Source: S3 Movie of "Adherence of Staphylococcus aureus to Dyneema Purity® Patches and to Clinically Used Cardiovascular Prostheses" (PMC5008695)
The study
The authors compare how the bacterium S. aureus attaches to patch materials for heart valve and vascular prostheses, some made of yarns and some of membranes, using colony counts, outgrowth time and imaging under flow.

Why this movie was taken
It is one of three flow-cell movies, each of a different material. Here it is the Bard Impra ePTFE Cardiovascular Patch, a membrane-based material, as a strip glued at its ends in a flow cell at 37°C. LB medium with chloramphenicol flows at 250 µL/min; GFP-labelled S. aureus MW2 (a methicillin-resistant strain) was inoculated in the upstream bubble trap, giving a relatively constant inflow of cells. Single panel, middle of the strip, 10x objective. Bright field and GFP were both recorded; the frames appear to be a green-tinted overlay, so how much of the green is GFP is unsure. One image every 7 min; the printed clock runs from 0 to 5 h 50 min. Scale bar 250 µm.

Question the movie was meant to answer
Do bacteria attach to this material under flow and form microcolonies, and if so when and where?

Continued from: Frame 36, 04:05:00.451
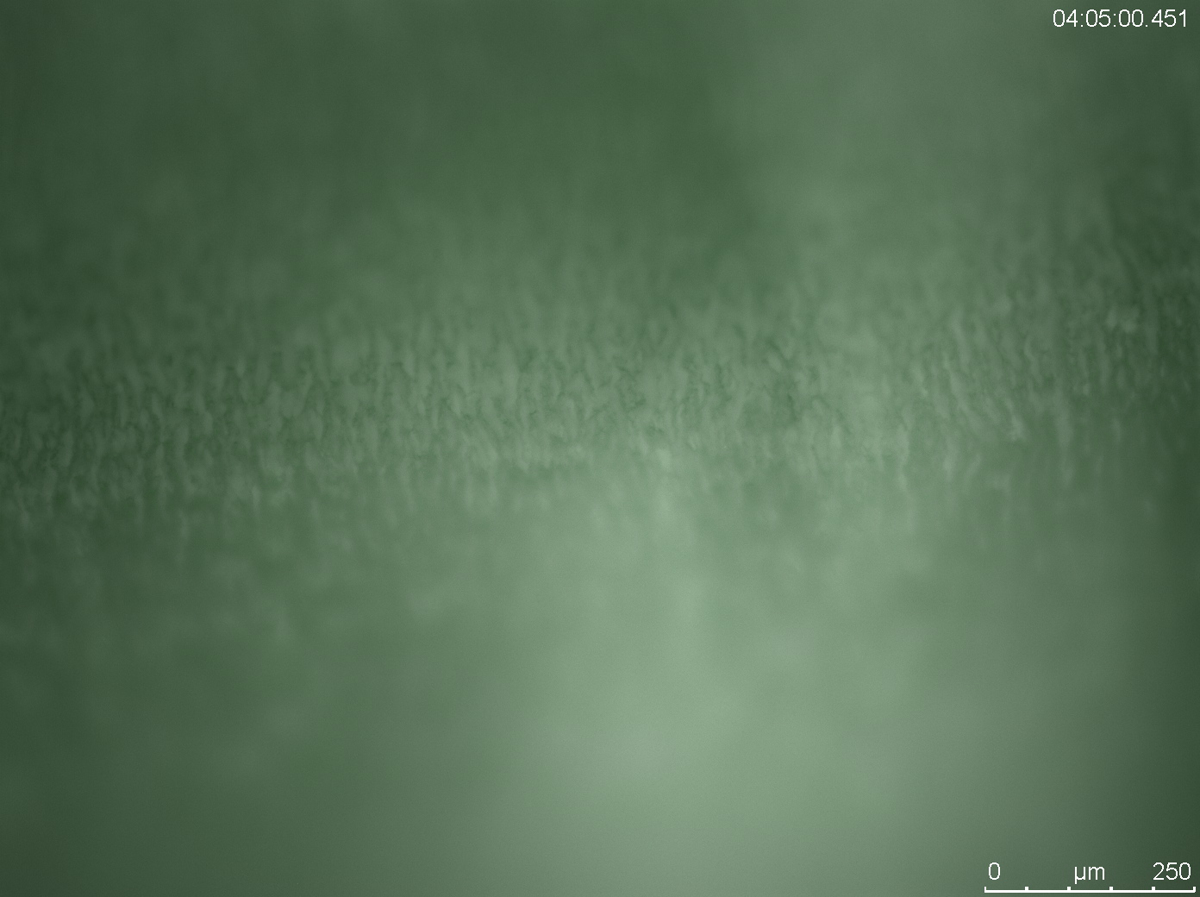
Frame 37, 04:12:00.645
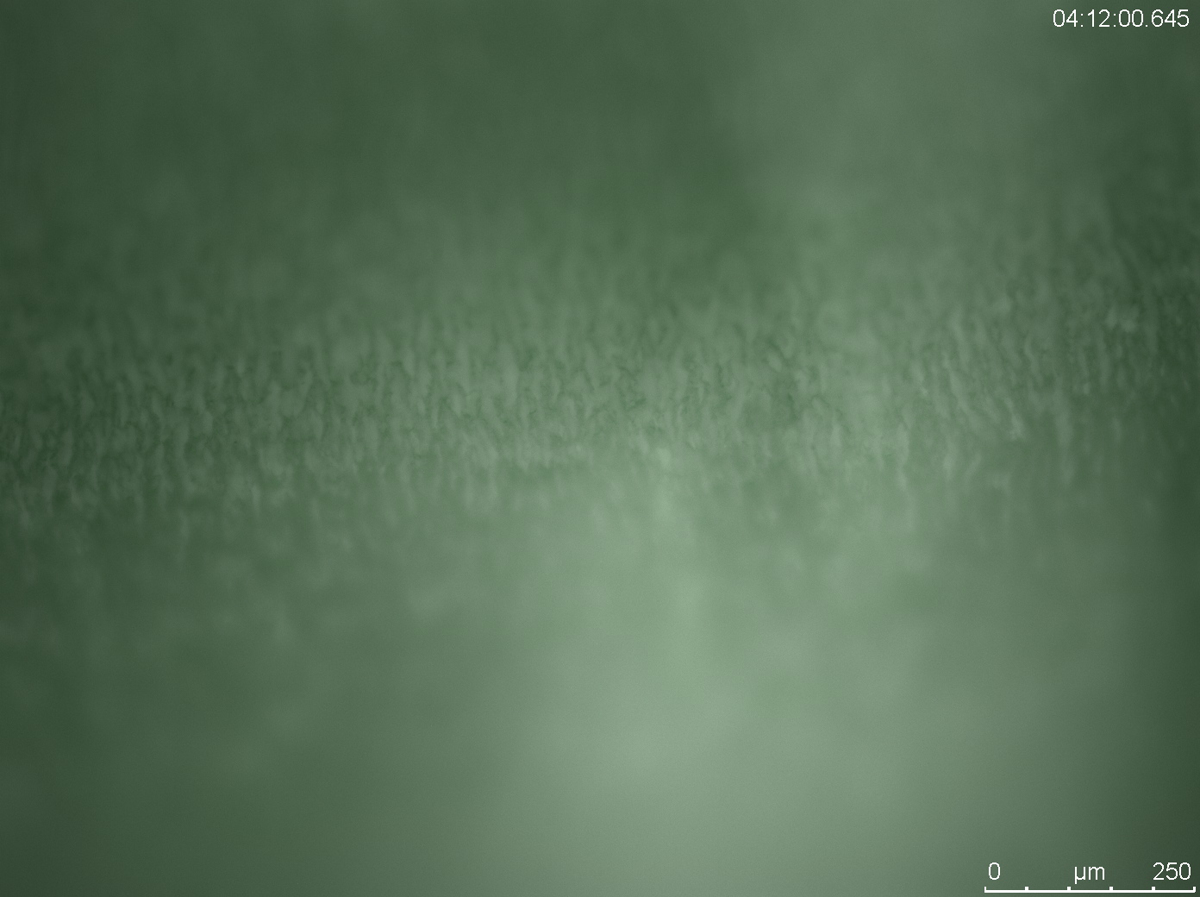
The bacteria still form no visible microcolony on the ePTFE at 4 h 12 min: the membrane's ridges and pits match those of seven minutes earlier, with no new spot among them. The soft tint has weakened over the whole field, sharp band and blurred membrane alike, whereas attached cocci would probably have gained nearly a fifth in number and kept their GFP in place. This looks like the same field-wide fluctuation as before.

The absence now covers more than the first settlers. A flat packet as wide as a ridge needs about 100 cells, or some 3 h 20 min of undisturbed doubling, but bright GFP can reveal smaller groups: in the paper's yarn-patch movies, clusters of 5–8 µm stood out within the first one to two hours. If the GFP display is comparable, groups that attached and grew here during the first two hours should be visible. Cocci that attached later, or lagged before dividing, could still lie below detection.

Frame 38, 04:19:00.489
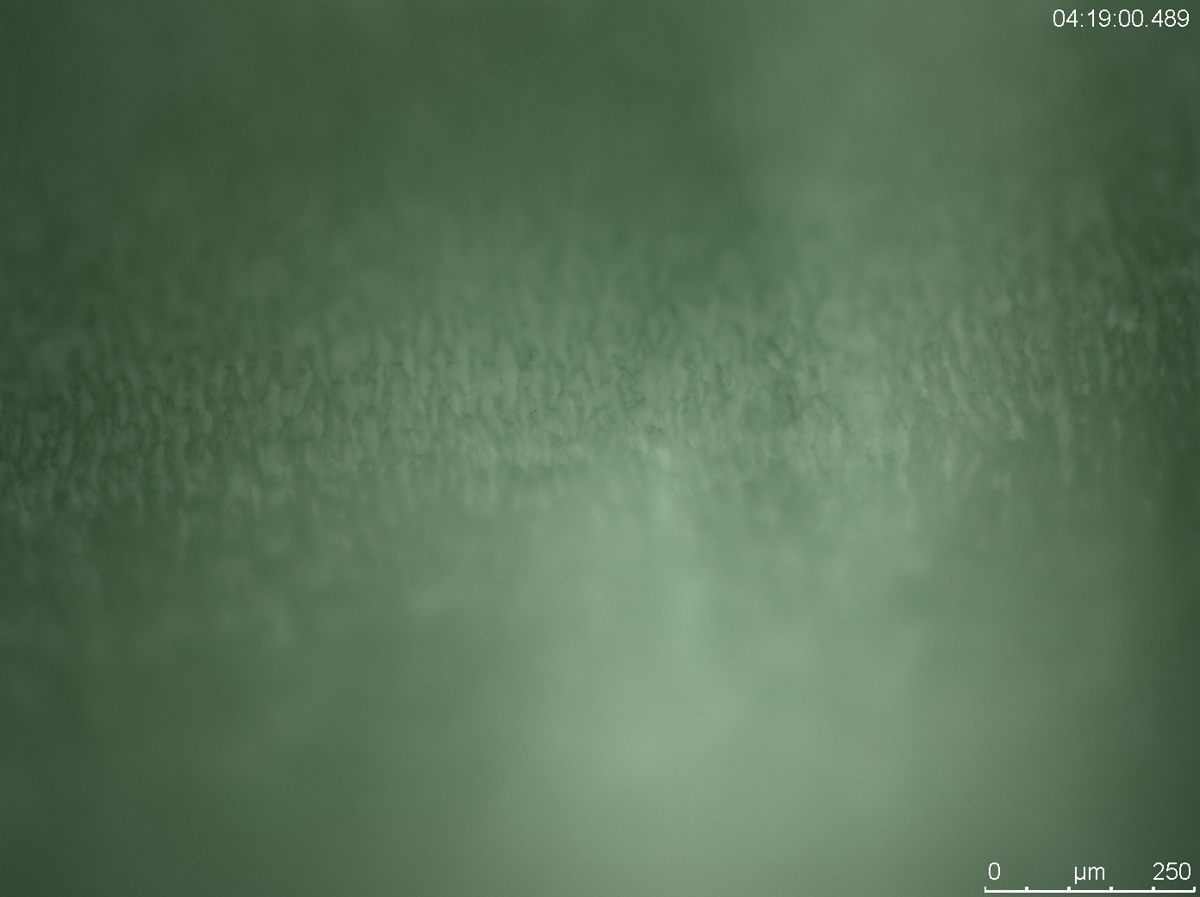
The bacteria still form no visible microcolony on the ePTFE at 4 h 19 min: the membrane's ridges and pits can be matched to those of seven minutes ago, and no discrete spot has joined them. Tint has returned to many gaps in the middle of the sharp band and to blurred membrane on both sides at once. So broad a rise in less than a quarter of a division is again too fast for growth alone, and it repeats a cycle that has faded each time before. Only persistence would make it evidence of GFP-bearing cells.

If scattered cocci are present, the flow probably also shapes their behaviour. *S. aureus* senses crowding through a secreted peptide, which steady flow tends to wash away in other systems. Sparse cells here would then probably keep *agr* signalling low, favouring surface adhesins over the surfactant peptides that help disperse clusters. Simple failure to land or loss of daughters to shear would therefore explain the missing colonies better than programmed dispersal.

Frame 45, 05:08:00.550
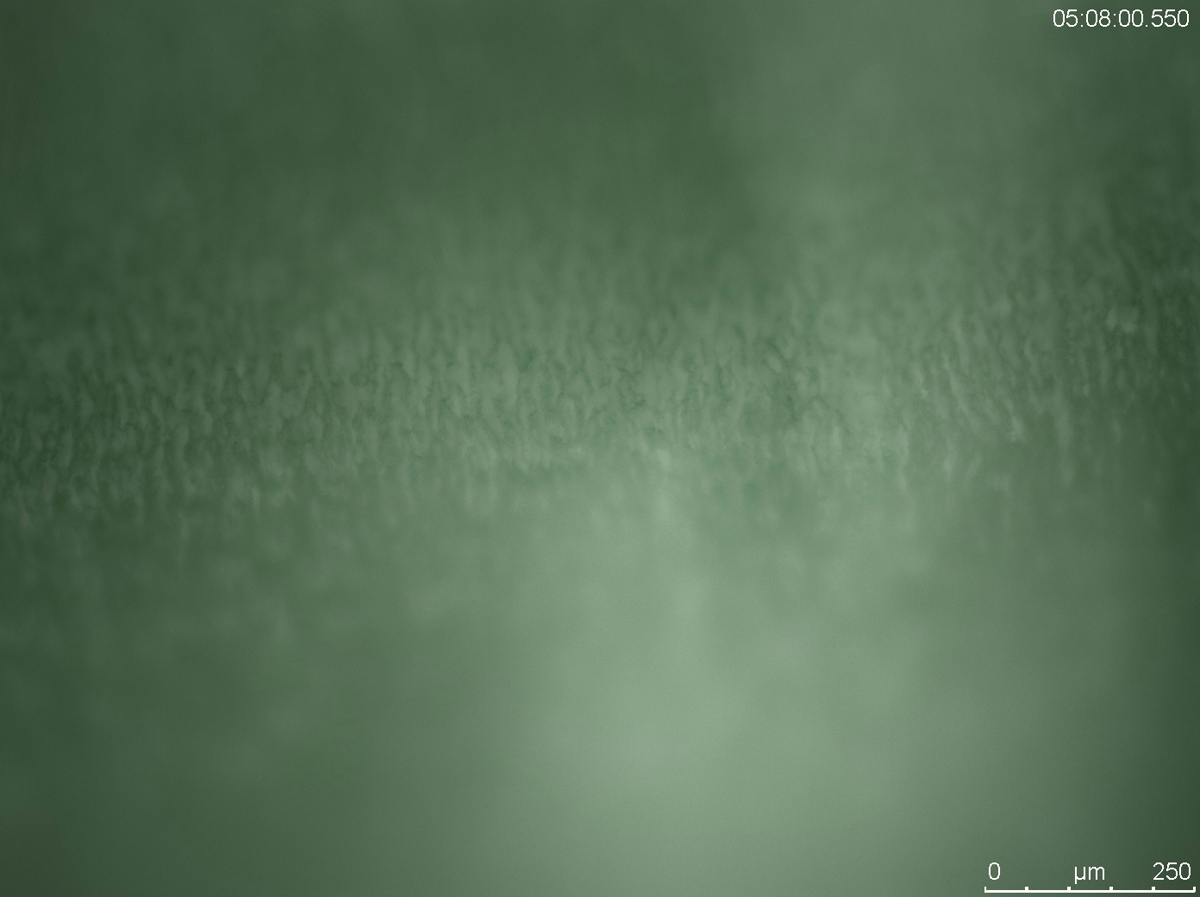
The flow still carries GFP-bearing cells or clumps past the ePTFE, and they still do not visibly accumulate. At 4 h 47 min a sharp line about 70 µm long lies over the blurred membrane along the flow; it was absent at 4 h 40 min and is gone at 4 h 54 min. An object of that brightness stuck in the plane of focus should have shown as a bright point.

The bacteria form no visible microcolony by 5 h 08 min. The tint eased around 4 h 40 min, was stronger from 4 h 47 to 5 h 01 min, then faded everywhere, while attached cocci should have tripled over these 49 minutes. A founder from the start could now number about 1,200 cells, a ball some 13 µm across, which gaps could not easily hide. With cells arriving, the likelier failures are capture and retention: fluorinated ePTFE without a plasma-protein coat may offer weak anchorage, though slow growth or shed daughters could also explain this.

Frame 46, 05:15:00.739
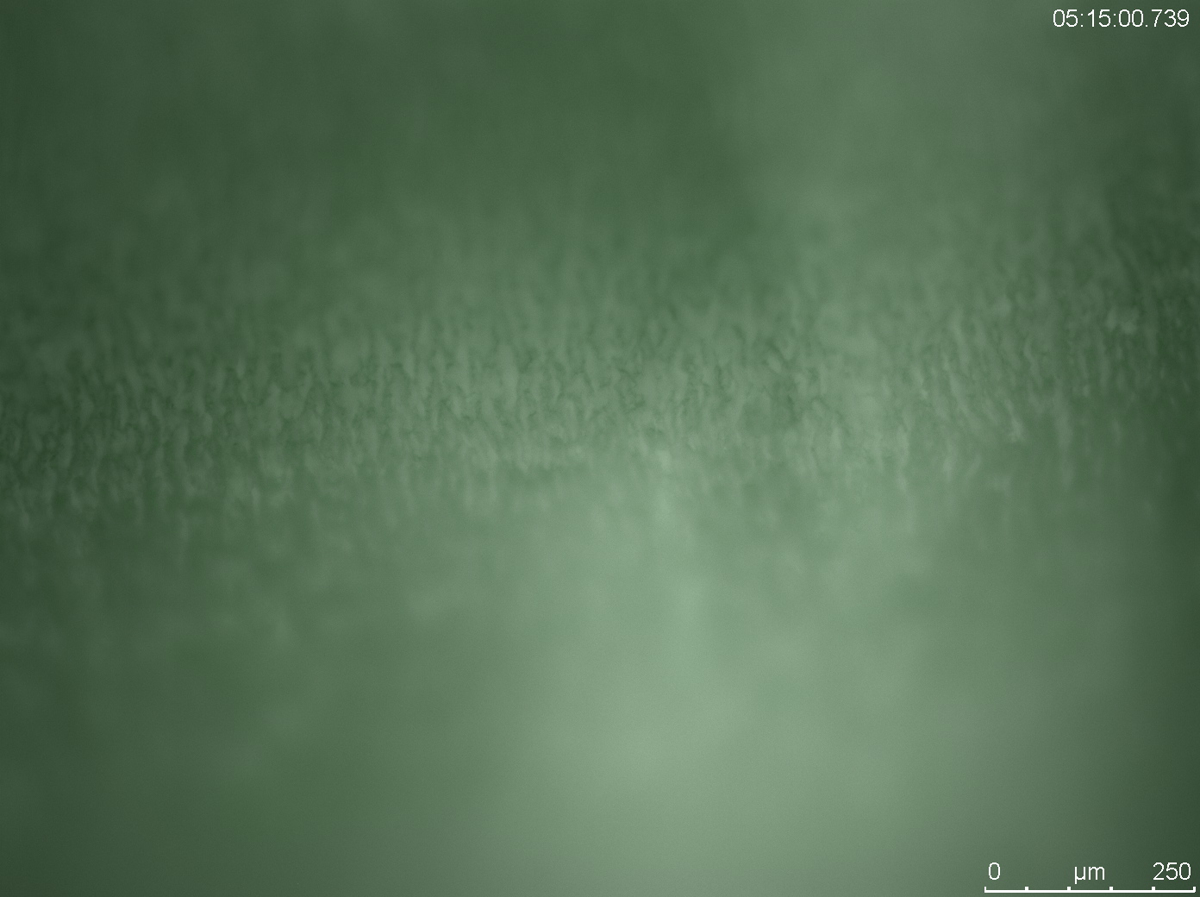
The bacteria still form no visible microcolony on the ePTFE at 5 h 15 min: the membrane's ridges and pits match those of seven minutes earlier, and no discrete spot has joined them. Tint has returned together to many gaps in the middle of the sharp band and to blurred membrane on both sides. Division would add less than a fifth to the cell number in this time, so growth alone is again a poor explanation. An influx of cells or a colour-balance shift could do it, and earlier returns have faded.

One refuge deserves more weight than the last note gave it: cocci are small enough to enter the membrane's pores, where light scattering would blur even a sizeable cluster. Water-repellent ePTFE tends to hold air in its pores, however, which probably limits entry by medium and cells. Cells lodged there should also keep their GFP, so only a lasting signal would support this.

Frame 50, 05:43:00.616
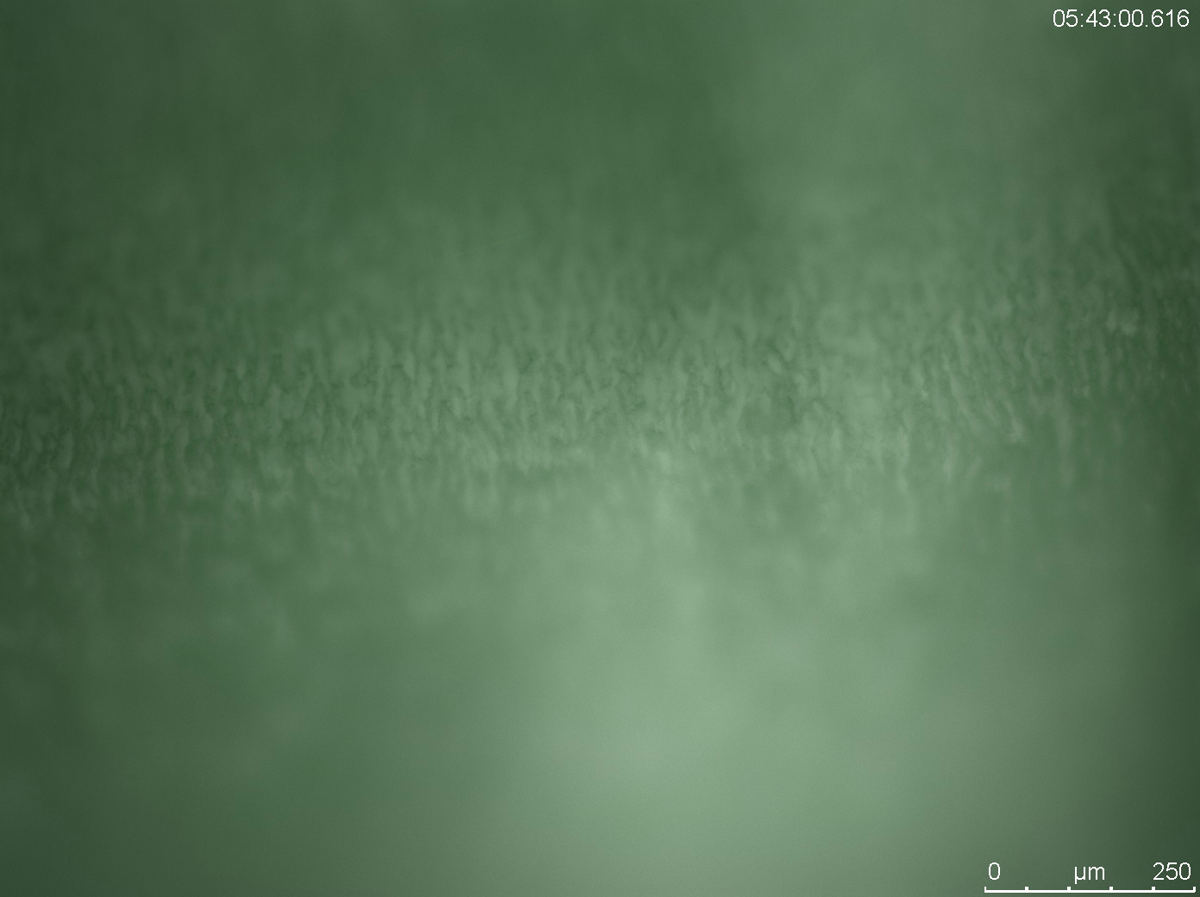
GFP-bearing cells or clumps are streaming past the ePTFE again: faint lines appear over the blurred membrane at 5 h 36 min, and at 5 h 43 min one bright line some 100 µm long and about 5 µm wide lies near the band. Had that object stayed put in focus, its light would have been concentrated roughly twentyfold into a conspicuous point. No such point stands anywhere among the ridges, so arrival has not led to visible capture.

The bacteria still form no microcolony at 5 h 43 min. The tint that returned at 5 h 15 min did not build up at fixed sites, and in the last seven minutes it rose over almost the whole strip, to about its level at the start. Attached founders should give patchy, local gains, so a field-wide shift fits better. A denser suspension shed from growth upstream could add to the glow, and the passing lines make that somewhat easier to imagine, but it remains a guess.

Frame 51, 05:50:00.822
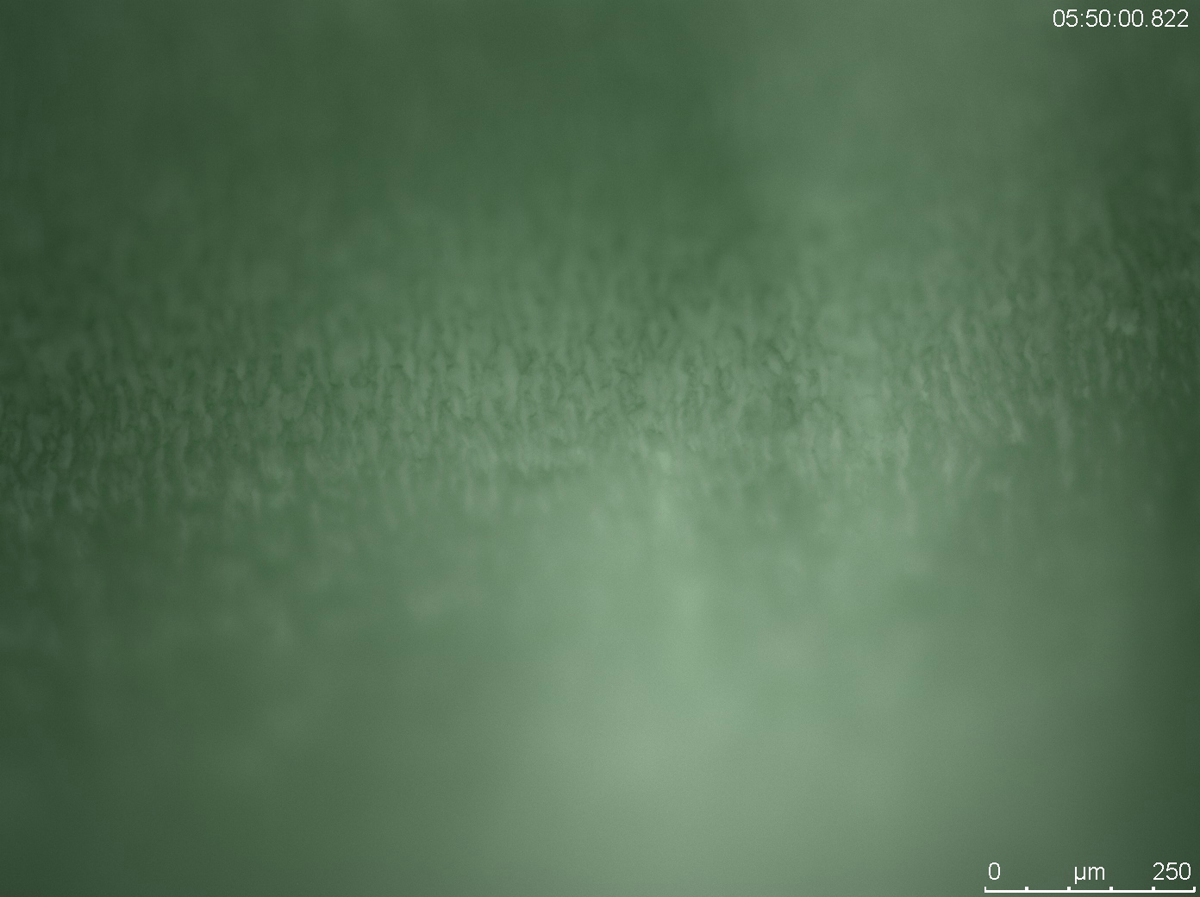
The bacteria end the movie, at 5 h 50 min, still arriving at the ePTFE but without a visible microcolony. Further lines of passing GFP-bearing objects lie along the flow: one about 35 µm long close to the sharp band, another about 140 µm long far from it. If both crossed during the same exposure, the longer was moving faster, probably higher above the membrane where shear flow is quicker.

No discrete spot has grown among the ridges. The nearly strip-wide tint has already eased over most of the field, so it does not mark accumulating cells. An unhindered founder from the start could now number about 3,000 cells, and by this time GFP covers much or nearly all of the field in the paper's yarn-patch movies.

*S. aureus* reaching the sharp band therefore probably failed to anchor, grew slowly or lost its daughters to the flow. The movie cannot separate these, nor exclude single cells, late arrivals or colonies deep in the pores. It shows no detectable microcolony formation here, not an absence of adherence.

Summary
*S. aureus* is non-motile, so flow must carry each coccus to the patch. There it must anchor, divide and keep its daughters against shear to build a microcolony. Host-protein adhesins probably had little to bind in LB, leaving contact mainly to wall chemistry and proteins such as Atl, which clinical MRSA needs to attach to polystyrene (PMC4309206).

From 0 to 5 h 50 min, about 88 mL of medium passed, yet no discrete, growing spot appeared among the ePTFE ridges. Bacteria were very probably passing: thin lines in the GFP signal alone, roughly 35–140 µm long and nearly parallel, appear in single frames and vanish by the next. A faint one is seen at 1 h 31 min, clear ones at 1 h 59, 2 h 06, 2 h 20, 2 h 27, 4 h 47, 5 h 43 and 5 h 50 min, and fainter ones at 2 h 55 and 5 h 36 min. They fit cells or clumps smeared along the flow during the exposure.

A soft tint rose and fell over the sharp band and the blurred membrane together, and was about as strong at 5 h 43 min as at the start. Gaps between ridges gained no signal relative to the ridges. Attached cells with stable GFP should instead have accumulated signal at fixed sites.

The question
The movie answers this largely in the negative for microcolonies: none is detectable in the sharp band at any time, so no time or place of formation can be given. Comparing 0 min with 4 h 12 min and 5 h 50 min shows the ridge texture persisting without added clusters. The band in focus also moved about 100 µm in the image, while the membrane moved only about 20 µm, so some membrane blurred at first was later seen sharply, again without colonies.

The paper's two yarn-patch movies show what growth looks like in this assay. Fixed GFP clusters of about 5–8 µm stand out within one to two hours, and GFP covers much or nearly all of the field by the end. Display settings may differ, but this contrast is far larger than any change on the ePTFE.

Whether single cells attached is not answered. Isolated cocci, late arrivals, slow growers, cells whose daughters washed away, and colonies in pores or on membrane that stayed blurred could escape detection. This is one field of one strip, so it shows little retained growth here, not resistance to adherence. In other work, methicillin-susceptible *S. aureus* did form biofilm on a heparin-surfaced ePTFE graft in 24 h (PMC10100994).

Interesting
1. GFP-bearing objects passed repeatedly but none is seen to stay. A clump whose light was spread over 100 µm would, if stuck in focus, have been roughly twenty times brighter at one point. Weak capture is therefore a better explanation than lack of supply, though how many passed near enough to touch is unknown. Moderate confidence; test with separate GFP images at short exposure, faster imaging and timed effluent counts.

2. Lines tend to be longer farther from the sharp band (clear in the 35 and 140 µm pair at 5 h 50 min). Cells higher in the shear flow should move faster, so line length may report distance from the membrane. Low to moderate confidence; test with a known exposure time and beads at set heights.

3. Early founders left no visible clusters after several possible generations. Weak anchorage, slow growth or poor daughter cohesion could explain this. Moderate confidence that retained growth was low in the sharp band, low for any mechanism. Test with higher-magnification tracking, DNase or plasma-coated patches, ethanol-prewetted against dry ePTFE, and colony counts from strip and effluent.

